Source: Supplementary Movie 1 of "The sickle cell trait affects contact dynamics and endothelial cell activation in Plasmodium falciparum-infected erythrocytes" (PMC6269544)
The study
The authors perfuse infected human red blood cells, with either normal haemoglobin (HbAA) or sickle cell trait (HbAS), over a confluent layer of human dermal microvascular endothelial cells in a flow chamber. They track single cells and compare their motion with computer simulations.

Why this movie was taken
It is an example of an HbAA cell carrying a trophozoite-stage parasite (about 26 h after invasion). Fluorescence microscopy, single channel, shown as bright on black. SYBR Green labels parasite DNA; the red cell body and the endothelium are not labelled. The parasite nucleus lies off-centre in its host cell and the focal plane is on top of the endothelium, so brightness is used as a readout of the parasite's height. Wall shear stress 0.03 Pa. The methods give 0.033 s between frames; no clock is printed. The white bar at lower right is 20 µm.

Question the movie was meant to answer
How does the infected cell move along the endothelial layer under flow, and how do its speed and brightness behave over time?

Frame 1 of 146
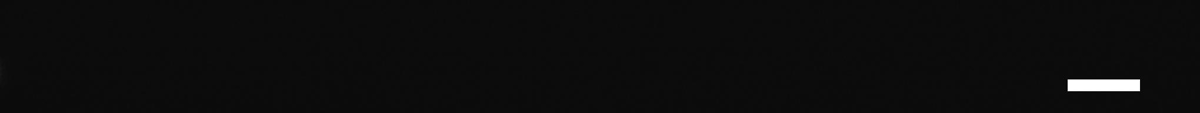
A red cell carrying a *P. falciparum* trophozoite is about to travel over living microvascular endothelium, a stand-in for the small vessels where infected cells sequester. By about 26 h, the parasite has exported proteins that build knobs on the host membrane and present the adhesin PfEMP1, which in other work binds endothelial receptors such as CD36 and ICAM-1. Parasite growth also stiffens the red cell. Shear pushes the cell downstream and turns it near the wall, while short-lived bonds hold it back. The balance decides whether it drifts freely, flips, rolls or arrests, and arrest keeps the parasite away from clearance in the spleen.

Only parasite DNA is labelled, so the host cell and endothelium are present but dark. Because the nucleus sits off-centre, rotation of the host should carry it toward and away from the focal plane on top of the endothelium; speed and brightness together can therefore test for flipping or rolling.

At this moment almost no SYBR Green signal is in view. A very faint glow at one end of the field is probably the parasite just entering, partly cut off or out of focus. Whether its host already touches the endothelium cannot be judged yet.

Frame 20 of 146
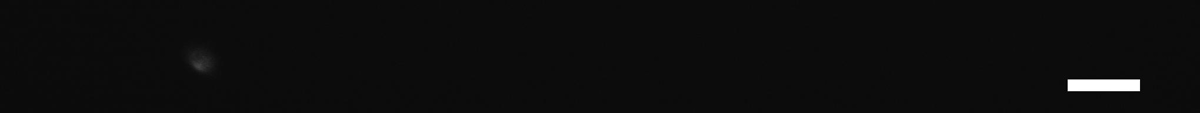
The infected cell is travelling downstream without arresting, and it is probably turning over as it goes. The faint glow noted earlier was indeed its parasite entering. The SYBR Green signal is broad and dim at first, faintest around frame 7, compact and brightest around frames 14–17, then weaker again by frame 20, as expected if the off-centre nucleus swings down toward the endothelium and lifts away.

Speed partly fits this: the nucleus advances at roughly 100–120 µm/s while dim and about 80 µm/s near its brightest. In a rotating cell, a nucleus on the upper side adds rotation to forward motion, while one near the wall subtracts it. The nucleus covers about 25 µm between dimmest and brightest, well beyond half a red cell's circumference, so tight rolling without slip is unlikely. Flipping with slip, with few or no bonds, fits better. The whole cell sinking into slower flow and rising again could look similar; repeated cycles would favour rotation.

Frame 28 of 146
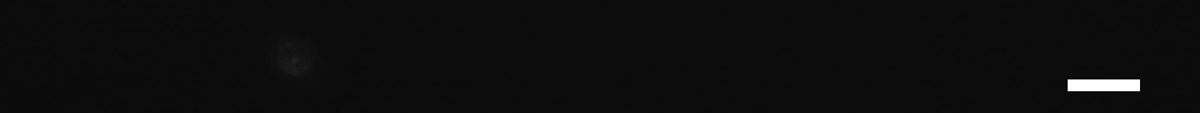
The infected cell is probably passing the top of its first turn, with the parasite nucleus on the side facing away from the endothelium while flow sweeps the host onward. SYBR Green fades from frame 20, is faintest at about frame 26 as a broad ring with a central spot, and has begun to regain brightness by frame 28; the ring is the blur of DNA out of focus, not the host's outline. As the signal fades, the nucleus speeds up from about 85 to 105 µm/s, then eases to about 100 as brightening begins, repeating the link between dimness and speed and showing no sign of bonds capturing the cell.

The two dimmest moments, around frames 6-7 and 26, suggest a cycle of about 0.65 s. At 0.03 Pa in a water-like medium (my assumption), shear would be about 30-40 s⁻¹, and a stiff disc should tumble at roughly that pace, so hydrodynamic flipping is plausible without adhesion. One cycle still cannot exclude the whole cell rising into faster flow; a second full brightening with slowing would help.

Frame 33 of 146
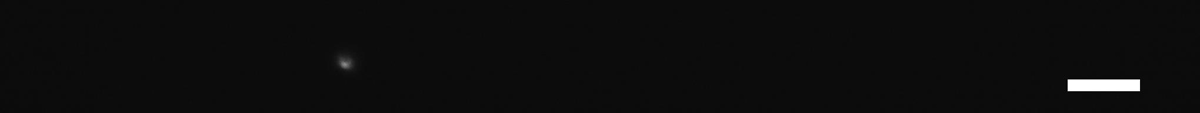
The infected cell is probably in the downswing of its turn, bringing the parasite's nucleus back toward the endothelium. From frame 29 the SYBR Green signal gains brightness, and its broad ring of defocus shrinks, first to a lopsided crescent and then to a compact spot by frame 33. Over the same interval the nucleus slows from about 95 to 70-75 µm/s, but it never stops.

This is the second brightening with slowing that the earlier note asked for, so it strengthens the case for rotation: near the wall, the nucleus's backward motion around the host's centre subtracts from the forward drift. Whole-cell sinking now looks less likely. Red cells settle at only a few µm/s in other work, too slow for so rapid a refocusing, although uneven endothelium could still deflect the cell.

Transient bonds might add some drag, but the slowing does not require them. If the cycle of about 0.65 s holds, brightness should peak around frames 34-36.

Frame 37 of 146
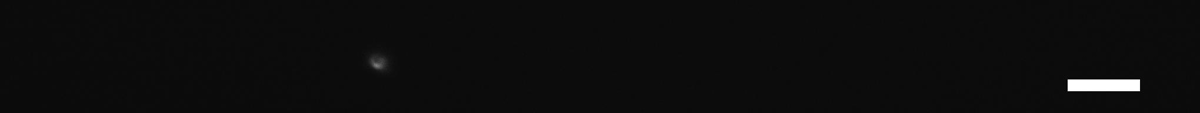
The infected cell has probably carried the parasite's nucleus through its lowest point and begun lifting it away again, completing one full turn since the first brightening. SYBR Green peaks at frames 34-35, then dims and reopens into a lopsided ring by frame 37. The nucleus is slowest around the peak, at about 70 µm/s, and has hardly regained speed by the end.

The peak-to-peak interval is about 0.63 s, in line with the spacing of the dim points. The cell moved about 55 µm in that turn, more than twice a red cell's circumference. It is therefore slipping while it flips, rather than rolling with its membrane held to the endothelium.

The nucleus passes this low point more slowly than the first one, at about 80 µm/s. A closer approach to the endothelium or brief PfEMP1-receptor bonds could explain that, but the cell never stops, so firm adhesion is not evident.

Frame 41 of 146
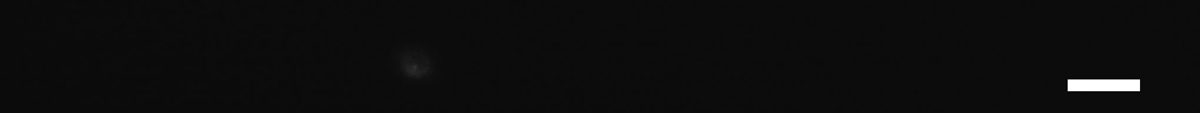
The infected cell is probably in the rising half of its second turn, lifting the parasite's nucleus off the endothelium and toward the faster flow. SYBR Green falls in every frame, and its lopsided crescent spreads into a faint, diffuse disc by frame 41, as expected when DNA moves steadily out of the focal plane. Over the same 0.13 s the nucleus speeds up from about 65-70 to 85-90 µm/s, so dimming and acceleration again go together.

The slow pass near the wall therefore did not lead to capture. Speed recovers gradually, without the pause and sudden jump that might mark the breaking of a strong bond. Weak or very brief PfEMP1-receptor bonds remain possible, but hydrodynamic flipping is enough to explain the motion.

The nucleus has not yet regained the 95-110 µm/s seen when it was dimmest, so it is probably still below its highest point. A 0.6-0.65 s cycle would put that around frames 44-45.

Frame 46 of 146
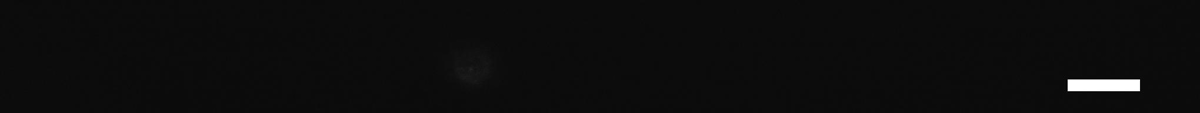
The infected cell has probably brought the parasite's nucleus near the top of its second turn, facing away from the endothelium and into faster flow. SYBR Green keeps fading and spreads into a broad, faint disc with a weak central spot by frames 45-46, much as at frames 26-27. The nucleus speeds up steadily from about 85 to 100 µm/s, though so faint a signal is hard to locate precisely.

This dim phase comes about 0.63 s after the last, matching the spacing of the bright peaks, so the turning looks regular, and the slower pass near the wall did not stop the host regaining most of its speed. The size of the speed swing also fits: about 15-20 µm/s either side of the mean, at about 10 radians per second, puts the nucleus roughly 1.5-2 µm from the rotation axis, well inside a red cell. That favours flipping over changes in whole-cell height. Brightening has not clearly resumed.

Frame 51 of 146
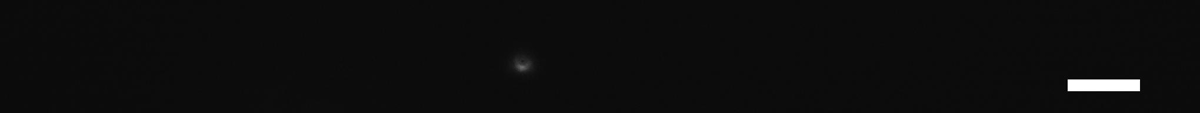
The infected cell has probably carried the parasite's nucleus over the top of the second turn and is swinging it down toward the endothelium for the third time in view. SYBR Green is faintest around frames 45-46, then its disc contracts into a brightening crescent by frame 51, while the nucleus slows from about 95-100 to 75 µm/s. Successive dim points fall about 0.65 s apart, so this repeat makes sustained flipping more convincing than a chance deflection by uneven endothelium.

The turn may not be quite even: after each bright peak the nucleus took about 0.35 s to reach its dimmest, yet it returned to focus in slightly under 0.3 s last time and is following a similar course now. A flattened, fairly stiff host turning unevenly beside the wall could do this, as could brief adhesive drag, though dim points are hard to time. A 0.6-0.65 s cycle would put the next peak around frames 53-54.

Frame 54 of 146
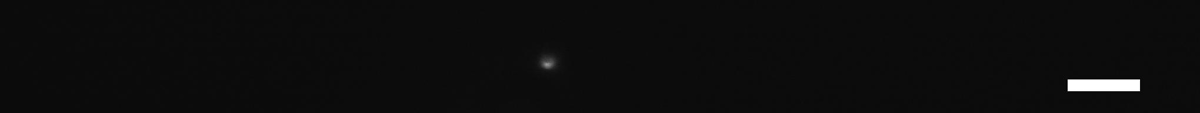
The infected cell has probably swung the parasite's nucleus to, or almost to, the bottom of its third pass beside the endothelium, and the flow still carries it on without a pause. SYBR Green brightens in each frame while the dark centre of its defocused crescent fills in. The signal is now about as bright and compact as at the earlier low passes and its gain is levelling off, so the peak is here or very near. It is at least 0.64 s after the last one, so the turn is holding near, or slightly beyond, the estimated 0.6-0.65 s.

The nucleus advances at a nearly constant 70-75 µm/s, as expected where rotation carries it almost directly backward relative to the host. Across the three low passes, its speed has been about 80, 70 and now just over 70 µm/s. The slower second pass has therefore not been followed by further braking so far, which gives no sign that PfEMP1 bonds are accumulating, though weak, brief contacts remain possible.

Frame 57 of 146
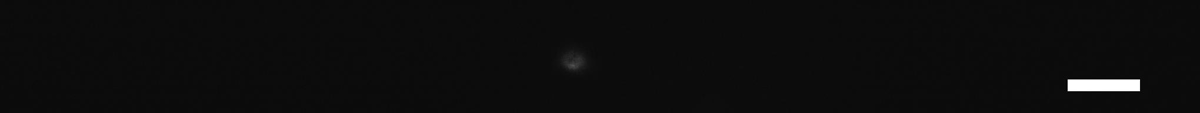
The infected cell has probably carried the parasite's nucleus past its third low point and started lifting it off the endothelium again. SYBR Green peaks at frame 54 and then dims in every frame, its crescent spreading into a fainter, grainy disc by frame 57. Successive peaks are about 0.63-0.64 s apart, which supports regular flipping.

The nucleus advances at about 70-75 µm/s, recovering to nearly 80 at the end. It never pauses, and no capture is evident.

This upswing starts a little faster than the last one: the signal loses about half its peak brightness in roughly 0.1 s, against about 0.15 s after the previous peak. The host may be turning more quickly here, or crossing a raised part of the endothelium that puts it above the focal plane; a tilt in its turning axis is another possibility.

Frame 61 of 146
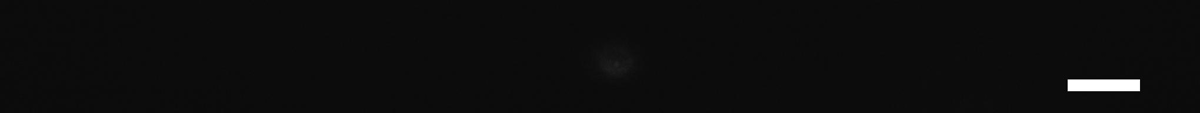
The infected cell is probably in the rising half of its third turn, carrying the parasite's nucleus up from the endothelium into faster flow. SYBR Green dims in every frame and spreads from an uneven disc into a broad, faint haze with a weak central spot. The nucleus speeds up from about 80 to 95 µm/s, so any drag during the last low pass was brief and did not end in capture.

The DNA is defocusing sooner this time. About 0.23 s after its peak, the signal already resembles the dim state that took about 0.35 s to reach last turn, and the nucleus is also somewhat faster than at the same stage then, about 95 against 85 µm/s. Dimming and speed both running early fits a quicker upswing; passage over raised endothelium, which would lift the nucleus above the fixed focal plane without bringing it faster flow, explains only the dimming. If the 0.6-0.65 s rhythm holds, the nucleus should be dimmest around frames 64-66.

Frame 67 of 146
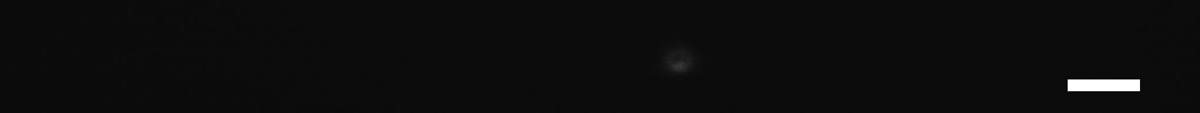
The infected cell has probably carried the parasite's nucleus over the top of its third turn and begun swinging it back toward the endothelium. SYBR Green is faintest around frames 61-63, then gathers into a brightening, lopsided crescent by frame 67, while the nucleus slows from about 95 to 80 µm/s. Dimness and speed still move together, and the flow carries the cell on without capture.

My forecast of a dimmest point at frames 64-66 was late: it came only about 0.5 s after the last one, against 0.6-0.7 s before. Because speed also stopped rising early, a quicker upswing now looks more likely than raised endothelium alone, although timing so faint a signal is uncertain by a frame or two. A stiff, flattened host could turn unevenly like this without adhesion. The next peak will help: around frames 69-71 would mean this turn is shorter, whereas 73-74 would keep the usual spacing between peaks.

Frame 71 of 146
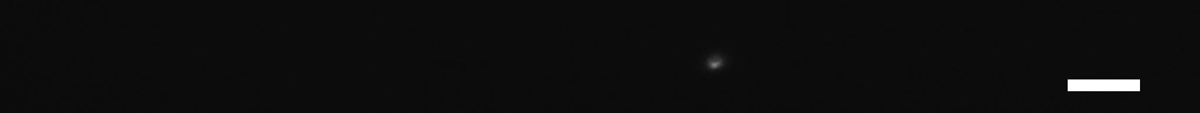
The infected cell is probably swinging the parasite's nucleus down through the last part of its fourth approach to the endothelium, while shear carries the host on without capture. SYBR Green brightens in every frame and its crescent contracts to a compact, still lopsided spot by frame 71, so the DNA is nearing the focal plane. The nucleus holds at about 75 µm/s, slightly slower than just before and within the 70-80 µm/s of earlier low passes. PfEMP1 bonds, if any form here, are therefore not yet adding measurable drag from one turn to the next.

Brightness is still rising 0.56 s after the last peak, so a shorter turn survives only if frame 71 is itself the peak; otherwise the turn is moving toward its usual 0.6-0.65 s. The early dimmest point would then reflect uneven turning, with a quick upswing followed by a slow return, rather than a faster cycle.

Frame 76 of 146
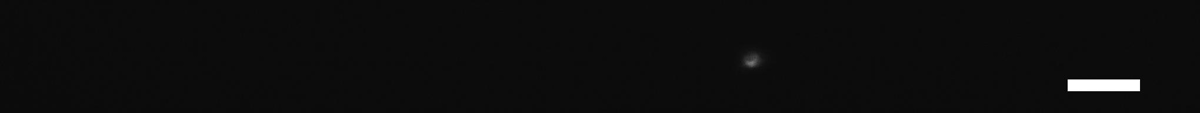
The infected cell has probably carried the parasite's nucleus through its fourth low point beside the endothelium and just begun lifting it away. SYBR Green is most compact and brightest at frames 73-74, then dims and reopens into a crescent by frame 76. That puts this peak about 0.65 s after the last, so the early dimmest point reflected uneven turning, not a shorter turn: the nucleus rose in about 0.25 s and took about 0.4 s to come back down.

The nucleus slows from about 70 to just under 60 µm/s, the slowest low pass so far (about 80, 70, 70, now under 60), and has not clearly regained speed as it dims. Brief PfEMP1-receptor bonds could cause this, as could a host running closer to the wall or over uneven endothelium; rotation alone would predict the slowest motion at the peak, though a frame or two of lag is near the measurement limit. The cell does not stop. A return toward 90-100 µm/s during the upswing would make the drag transient; a lower top speed would suggest the whole host is slowing.

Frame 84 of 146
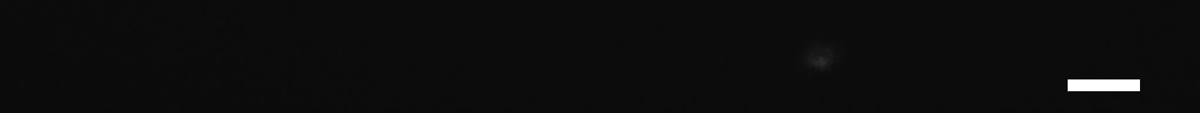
The infected cell has probably carried the parasite's nucleus up to the top of its fourth turn, but lower and more slowly than before. SYBR Green fades until about frame 83 as its crescent spreads into an uneven haze, then stops fading. It stays roughly twice as bright at its faintest as in earlier turns, and its blur is narrower, so the DNA is leaving the focal plane less far. The nucleus speeds up from about 60 to only about 80 µm/s.

At their dimmest, earlier turns had the nucleus moving at 95-105 µm/s. The slow fourth pass has therefore not been followed by the full recovery I suggested would mark transient drag; the whole host seems to be slowing. It may be running closer to the wall, where flow is slower and the nucleus would also stay nearer the focal plane, or its turning axis may have tilted; PfEMP1-receptor contacts may be slowing it without arresting it. DNA signal alone cannot separate these. The next peak, due around frames 93-95, will show whether turning has slowed too. An unchanged rhythm with slower travel would mean less slip, closer to rolling.

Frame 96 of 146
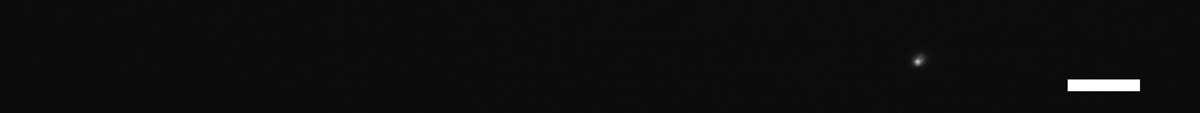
The infected cell has probably swung the parasite's nucleus down to a fifth low point, turning slightly more slowly and travelling less far per turn. SYBR Green is already regaining brightness by frame 86, tightens to a compact spot that is brightest around frame 95, sharper than at any earlier low pass, and weakens slightly by frame 96. That peak comes about 0.7 s after the last, against 0.63-0.65 s before.

The nucleus peaks at only about 80 µm/s around frames 84-85, then slows to about 55, slightly below the previous low pass. The host now covers about 48 µm per turn rather than 53-56: less slip, but still far from rolling.

In a near-linear wall flow, drift falls with height while shear, which drives the turning, barely changes. Running closer to the endothelium could therefore explain slower travel with a nearly kept rhythm, and DNA staying nearer the focal plane at both ends of the turn, without bonds, though brief PfEMP1 contacts remain possible. The narrower speed swing is not explained by height alone; a tilted turning axis might contribute.

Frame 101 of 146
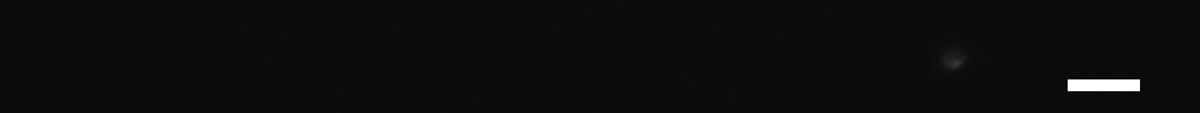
The infected cell is probably beginning its fifth upswing, lifting the parasite's nucleus off the endothelium at a slower travelling speed than in its first turns. SYBR Green dims in every frame, and its compact spot opens through a crescent into a faint, lopsided disc by frame 101, about 0.2 s after the peak. The DNA therefore leaves focus about as fast as in earlier turns, so rotation has not sharply slowed.

The nucleus is slowest just after the peak, at about 55 µm/s, and recovers to nearly 70. At this stage it moved at just over 80 µm/s in the second turn and just over 70 in the fourth, so the fall since the last turn is small and near the measurement limit.

Slow travel with only slightly slower turning means the cell still slips a little less per turn than it did at first. A host drifting closer to the wall, or repeated brief PfEMP1 contacts, could each do this. The cell has not arrested; a next peak much later than about frames 114-115 would suggest that turning is slowing too.

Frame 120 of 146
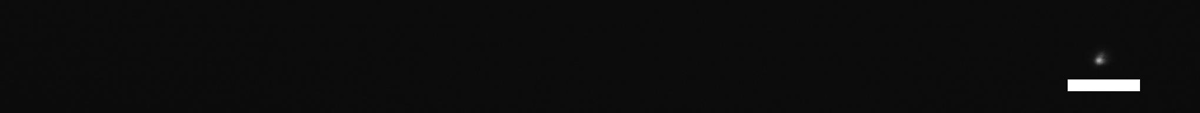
The infected cell has probably gone over the top of its fifth turn, swung the parasite's nucleus down to a sixth low point, and begun lifting it again, with turning as well as travel now measurably slower. SYBR Green is a faint disc around frames 103-106, tightens to a sharp spot brightest around frame 117, and dims by frame 120. That peak comes about 0.75 s after the last, later than the forecast of frames 114-115; the five turns have lengthened steadily, from about 0.63 s.

The nucleus tops out at only about 75 µm/s, then slows to about 50, slowest just after the peak and with no arrest. The host still covers about 48 µm, as in the previous turn, so travel and turning slowed together this time. Since the first turn, though, mean travel has fallen by about a quarter, from 90 to 65 µm/s, and turning rate by about a sixth.

Bonds pulling back at the wall would be expected to slow travel more than turning, towards rolling, which is only mildly so here. Greater viscous drag very close to the wall could slow both and would also fit the DNA's increasingly sharp focus at each recent low point, although brief PfEMP1 contacts or uneven endothelium remain possible.

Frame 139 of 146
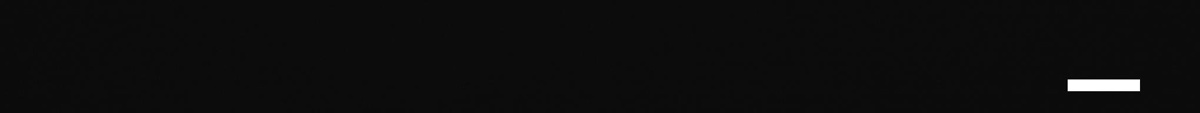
The infected cell has left the field downstream without arresting, after a shallower upswing than any before. SYBR Green dims only to a small crescent by frames 123-126, never to the earlier haze, then grows compact and brighter until the nucleus crosses the field's edge at about frame 133. This continues a trend: in each of the last turns the DNA has stayed nearer the focal plane at its dimmest. The nucleus speeds up from about 50 to 60-65 µm/s as it first dims, then holds near that speed, so the link between dimness and speed weakens but is not lost.

The signal is still brightening as it leaves, so the end of this turn is not seen. It lasted at least 0.5 s and covered at least 30 µm, which cannot show whether turning sped up or slip fell. A tilted turning axis, incomplete rocking, or a host lying closer to the wall could each make the excursion shallower.

Over about 330 µm, the cell averaged roughly 75 µm/s, slowing from about 90 to 60. Flipping with slip fits the passage; brief PfEMP1 contacts or running nearer the wall could explain the later slowing, and DNA signal alone cannot separate them.

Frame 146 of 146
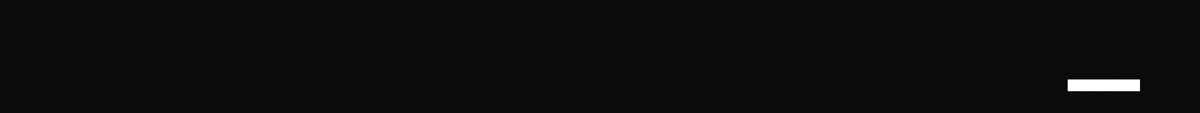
The system shows no further visible change: the infected cell has passed downstream, no second one enters, and no SYBR Green signal remains on this stretch of endothelium. The DNA-labelled parasite was therefore carried right through rather than captured here. What the host did after leaving the field is unknown, and the unlabelled endothelium, or any uninfected red cells, would look just as dark.

The whole passage answers the movie's question fairly well. This HbAA trophozoite-infected cell probably flipped its way along the wall: for five full cycles the nucleus was slow when bright and fast when dim, while each turn lengthened slightly, from about 0.63 to 0.75 s. Travel slowed more, and the nucleus's excursions out of focus became shallower from the fourth turn on. Brief PfEMP1 contacts, a course nearer the wall or a tilted turning axis could each contribute. Telling them apart would need the host's outline or comparison with simulations with and without bonds.

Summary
The trophozoite sits off-centre in a stiffened red cell, so its SYBR Green-labelled DNA reports host rotation as well as travel. Wall shear pushes the cell downstream and turns it. PfEMP1 bonds to endothelial receptors, if they formed, would oppose that motion.

The parasite enters at about 0 s and crosses about 330 µm by 4.4 s without arresting. Its DNA is brightest near 0.5, 1.1, 1.75, 2.4, 3.1 and 3.85 s. The nucleus is slow when bright and fast when dim, as expected if the host flips, swinging the nucleus down beside the endothelium and then up into faster flow. Five full turns lengthen from about 0.63 to 0.75 s, while mean travel slows from about 90 to 65 µm/s. The host covers about 55 µm per turn early and 48 µm later, so it slips rather than rolls. From the fourth turn the nucleus leaves focus less far. The cell leaves during a sixth turn, the shallowest, and no labelled parasite remains in view.

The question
The infected cell most likely flips along the endothelial layer, slipping as it goes. Brightness and speed oscillate in near opposition: bright, slow passes around frames 15-16, 34-35, 54, 74, 95 and 117 alternate with dim, faster ones around frames 26, 45-46, 61-62, 83 and 104-106. Frames 41, 59 and 79 above show the nucleus defocusing during upswings. The opposition is imperfect, because the slowest point can follow the peak by a frame or two, and it weakens after about frame 121.

The movie answers the description of speed and brightness clearly, but the mechanism only partly. The host's outline is not seen here. In the study's phase-contrast movie of another HbAA trophozoite-infected cell, the disc turns edge-on at intervals and the parasite changes between its leading and trailing ends, which supports the flipping reading. Adhesion cannot be separated from hydrodynamic drag. The speed is far above the rolling or flipping at under 1 µm/s recorded for cells held by CD36 [PMC7066226], so any contacts here were probably brief.

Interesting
Travel slows by about a quarter over five turns while the turning rate falls by only about a sixth, and the DNA stays nearer the focal plane. The host may run closer to the wall, or brief PfEMP1 contacts may accumulate. I am confident of the slowing but not its cause. Blocking CD36 and ICAM-1, or testing knobless parasites over the same endothelium, would help.

The nucleus is faintest in the first three turns, clearly less faint in the fourth and fifth, and never becomes faint in the last, while the speed swing narrows. The turning axis may have tilted toward the wall's normal, the host may have sunk closer to the wall, or it may finally only have rocked. The trend is measured, but confidence in its cause is low; a membrane dye with fast three-dimensional imaging could decide.

Turning looks uneven: in the first two turns the nucleus dims over about 0.35 s and refocuses in slightly under 0.3 s, but in the third and fourth it dims in about 0.25-0.3 s and takes about 0.4 s to return. Local endothelial height or transient contacts might shift the timing. Confidence is low because dim points are hard to time. Labelling the endothelial surface and comparing many cells over the same spots, and over smooth receptor-coated glass, would test this.

